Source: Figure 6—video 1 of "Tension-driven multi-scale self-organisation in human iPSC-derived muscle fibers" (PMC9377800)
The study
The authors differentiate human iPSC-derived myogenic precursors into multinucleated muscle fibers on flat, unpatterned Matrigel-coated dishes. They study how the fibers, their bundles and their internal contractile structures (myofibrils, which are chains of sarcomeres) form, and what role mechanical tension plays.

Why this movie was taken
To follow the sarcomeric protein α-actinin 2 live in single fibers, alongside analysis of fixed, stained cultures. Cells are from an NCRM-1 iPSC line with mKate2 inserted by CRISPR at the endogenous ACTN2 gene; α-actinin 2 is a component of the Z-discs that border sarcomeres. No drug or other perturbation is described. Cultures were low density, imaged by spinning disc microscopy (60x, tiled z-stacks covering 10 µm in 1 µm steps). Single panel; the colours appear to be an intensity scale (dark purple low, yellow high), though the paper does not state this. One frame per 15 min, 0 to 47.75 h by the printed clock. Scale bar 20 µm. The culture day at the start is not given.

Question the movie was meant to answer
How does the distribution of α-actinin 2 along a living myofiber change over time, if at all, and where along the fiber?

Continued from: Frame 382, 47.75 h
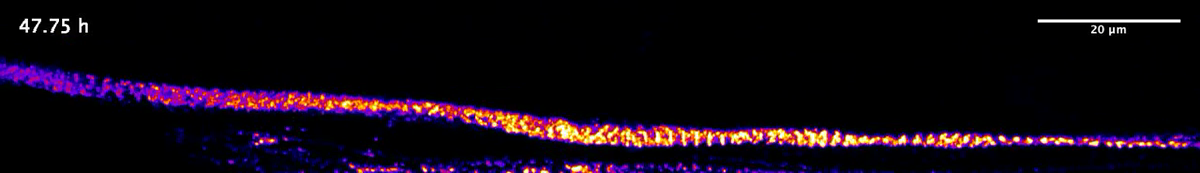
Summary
The fiber assembles contractile structure by gathering α-actinin 2, the actin crosslinker of Z-discs, onto actin bundles that myosin probably pulls taut. At 0 h the protein lay in unregistered puncta, brightest in two strands of the thick part and fading toward the taper. By 13.25 h detectable signal had spread distally to the field edge while the mid-region stretched, and by 15.75 h the mid-region had narrowed into a straight cable. From about 17 h coarse, often oblique bodies stood in a regular file about 3 µm apart along the mid-cable, most regular at 18 h and 24.5–30 h and only partly registered across it. The α-actinin 2-rich end retracted from about 19 to 24 h, then settled as a dense mesh. From about 28.75 h, and most strongly at 32.75–35.25 h, the cable and thick part slid toward this mesh, probably through actomyosin shortening against distal adhesions. Spacing fell to about 2.5 µm by 32 h, and the pattern then lost contrast. Patchy transverse bars about 2 µm apart appeared from 39.5 h and recurred to 47.75 h, despite bending at 44–46 h. Strands repeatedly merged and separated, so compaction was partly reversible.

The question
The movie answers this partly. α-Actinin 2 clearly redistributes: it is concentrated in the thick part at 0 h, along the newly formed cable at 15.75 h, in the distal mesh and cable at 29.50–37.25 h, and along a compact cable reaching the distal field edge at 47.75 h, with the proximal end dimmer. Its organization also changes along the middle of the fiber, from separate puncta to a 3 µm file in the mid-cable (about 17–31 h), then to locally registered 2 µm bars between fork and mesh (39.5–47.75 h). Displayed signal in the field rises roughly 1.7-fold from start to end, but neighbors, packing, blur, stitching and unknown display scaling contribute, so the movie does not separate new synthesis from transport, sliding or packing. One fiber, cropped at both ends and crossed by neighbors, cannot show whether this pattern is general.

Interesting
1. Register emerges in the shortened cable beside the mesh, which moves much less than the rest but still creeps back by several µm after 33 h. Distal anchorage may promote lateral alignment. I am confident of the location and unsure of the cause; local maturity could explain it. In developing fly muscle tension precedes myofibril assembly, and blocking spontaneous contractions disturbs cross-striation [PMC5399620]. Cutting the cable by laser near the mesh, or blocking myosin, should disrupt register if tension maintains it. Labelled adhesions would test anchorage.

2. The 3 µm file tightens as the cable shortens: to 2.8 µm at 30 h and 2.5 µm at 32 h, with bars at 2.0 µm from 40 h. Tracked stretches of cable lost roughly 20–40% of their length between 28 and 40 h, so the bars may be the same bodies drawn together, through shortening units or simple packing, with no need for subdivision. The spacings are fairly certain. The lineage is only probable, because contrast was lost at 33–39 h, partly across a stitching and focus change at 32.75 h. Faster imaging with photoconverted α-actinin 2 and labelled titin and myosin would decide.

3. Dark gaps between strands travel, expand and collapse, notably at 30.5–37 h and 43–44 h. Moving nuclei may part the bundles, or the strands may separate by themselves. I am unsure; imaging a nuclear label alongside mKate2 would decide.

